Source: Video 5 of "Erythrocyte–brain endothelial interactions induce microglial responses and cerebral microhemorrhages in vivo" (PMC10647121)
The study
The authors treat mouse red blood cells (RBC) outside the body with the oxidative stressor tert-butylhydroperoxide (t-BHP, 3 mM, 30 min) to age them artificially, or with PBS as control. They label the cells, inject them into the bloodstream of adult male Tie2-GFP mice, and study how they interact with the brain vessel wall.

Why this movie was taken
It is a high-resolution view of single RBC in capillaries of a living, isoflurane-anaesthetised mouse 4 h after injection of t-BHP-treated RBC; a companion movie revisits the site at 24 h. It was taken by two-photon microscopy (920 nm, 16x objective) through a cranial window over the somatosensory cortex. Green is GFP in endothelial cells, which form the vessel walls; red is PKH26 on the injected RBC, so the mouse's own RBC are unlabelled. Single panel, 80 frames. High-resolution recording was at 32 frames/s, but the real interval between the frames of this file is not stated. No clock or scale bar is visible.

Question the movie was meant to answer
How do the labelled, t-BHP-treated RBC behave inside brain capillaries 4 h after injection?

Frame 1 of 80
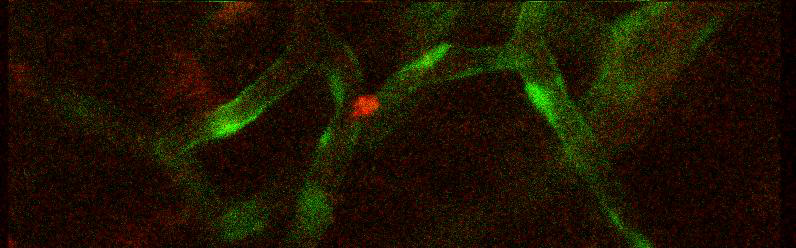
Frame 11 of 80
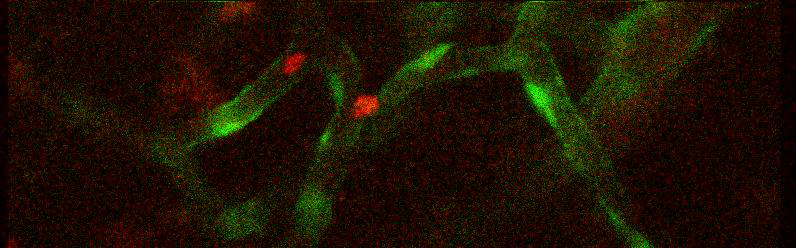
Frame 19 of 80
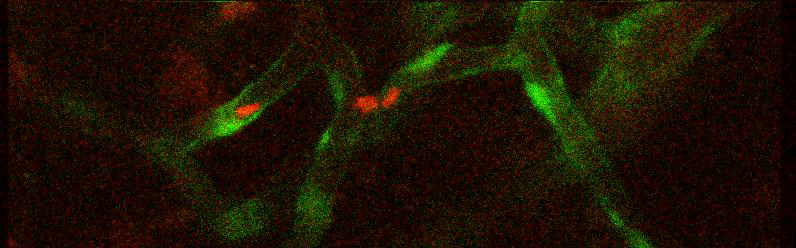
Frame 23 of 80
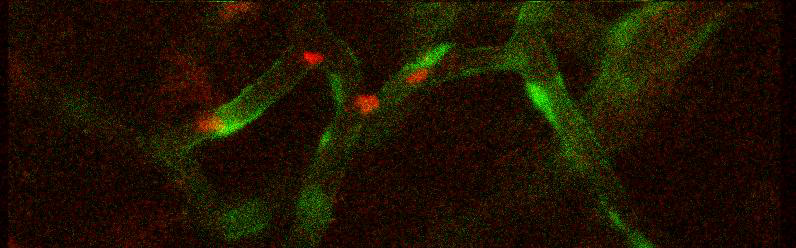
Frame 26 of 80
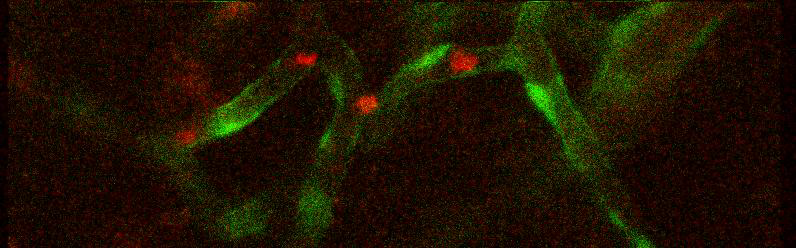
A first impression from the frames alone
Two labelled bodies share one arrest site, but only one is released. Seen: the fixed PKH26 body shrinks at frame 16 as a cell-sized body separates beside it, pauses, and moves off along that branch after frame 21. The remainder stays to frame 80. Inference: neighbouring treated RBC at the same site are held for unequal times, perhaps because one contacts the wall and the other only contacts the first cell. RBC-on-RBC trapping would let one stuck cell catch others. Splitting of one damaged cell is possible but less likely, because the released body is cell-sized.

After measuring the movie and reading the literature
One of two lodged red cells slips away
In one event in one movie, what looked like a single stuck, dye-labelled red cell at the mouth of a mouse brain capillary was probably two, and one moved off while the other stayed; what had held either cell was not tested.

Untested first: no z-stack, plasma dye, adhesion block or repeat exists for this site, so what held either cell is unknown. The claim rests on one event in one movie.

The observation holds. A red body fixed at the mouth of a side branch is single in frames 1-15, two-lobed at 16 and two bodies from 17. The smaller waits until frame 21, then travels down the right-hand branch; the other stays to frame 80. Vessels do not move, few pixels saturate and no frame is spliced. The site signal steps from 693 to 505 and stays level, so this is not bleaching.

Two cells are likely, about 80%. The remainder (mostly 358-543 units) and released body (318-332 while paused, up to 570 later) both fall in the range of the two free labelled cells. The lost part was mainly the lower-left edge, while the second body came out at the upper right, so it probably slid past its neighbour; the passage itself falls between two frames. Several measurements weaken this. Free-cell signal varies more than twofold, so a large fragment is not excluded. Visible signal rose at separation, from 725 to 855. Single frames overlap across the step, and the upper-right of the body hardly changed. A deeper vessel joins near the mouth.

The proposed mechanism, one stuck cell catching another, is not shown. A shared narrow mouth would look the same. The pause after separation is weak evidence: a free cell in the other limb stopped at almost the same frames, and the released cell paused again away from the site. A common flow pulse is unproven too, because overall synchrony is weak and later fast spells freed nothing.

Unequal release is not peculiar to treated cells. In the PBS control two of two lodged cells, in neighbouring branch mouths, left at different times, and the three contacts I noticed with the upper one were brief. The splitting event itself recurs in none of five other movies, one of which has no lodged body at the site and one of which was checked only automatically.

The paper says that stalls are dynamic, that some RBC flow slowly here and that control RBC can stall briefly. Figs 1 and 2 and the supplement text do not show this event. The nearest work opened, on brief stalls that flow may clear, follows no pair of cells. What is left is one filmed instance of a known kind: one counted stalled body may have been two cells.

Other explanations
1) One cell split into two, about 12%: for, pre-release signal of about 635 is below the highest free-cell reading (762) and free-cell signals vary widely; against, both parts are as large as free cells and the visible sum rose to 728-788. 2) The second body arrived from another plane at frame 16, about 8%: for, a dim deeper vessel joins near the mouth, at 24 h a blurred body appears there and then red on the right branch, and total visible signal rose at frame 16 onward; against, the fixed body lost its lower-left edge at that same frame for good. This includes the case where the fixed body merely turned. 3) Drift, saturation, splice or bleaching: rejected. 4) Unequal release specific to t-BHP or phosphatidylserine: not supported; in the PBS control 2 of 2 lodged cells left at different times (from about frame 42, and between 60 and 61), the first apparently lodging again further on from frame 53. They sat in two different branch mouths, so this is a parallel and not a copy.

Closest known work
Nearest opened: PMC10495839 (passages): brief cortical capillary stalls, mostly under 8 s, fewer around large arteriole dilations, presumably cleared by flow; it uses unlabelled RBC shadows and, in the passages read, follows no pair at one site. PMC13351919 (opened, passages): RBC linger at bifurcations in vivo, and rigid RBC linger LESS, which speaks against rigidity alone as the holding cause. PMC10647121 (source, opened): the same event on film, undescribed. Abstract only: PMC6053440 (stressed erythrocytes assemble on von Willebrand strings), PMC4364016 (phosphatidylserine-exposing RBC adhere to the wall), PMC11480766 (lingering in a microfluidic bifurcation). Left as new: one filmed instance of two labelled oxidised RBC at one brain capillary mouth with only one released.

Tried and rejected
Drift, saturation, splice and bleaching. Synchronous pauses across branches: weak, not accepted. A second case in the other t-BHP movies, 0 of 3: in Videos 3 and 7 the lodged bodies were fixed throughout; Video 9 was tested by persistence map only. In Video 7 a cell nears the lodged one in frames 36-39 and then disappears, so passage cannot be told. Micrometres and seconds were not used because the frame interval is not stated. Seven searches on stalls, lingering, trapping, sickle cells, bypass and eryptosis found no matching report in their listed hits.

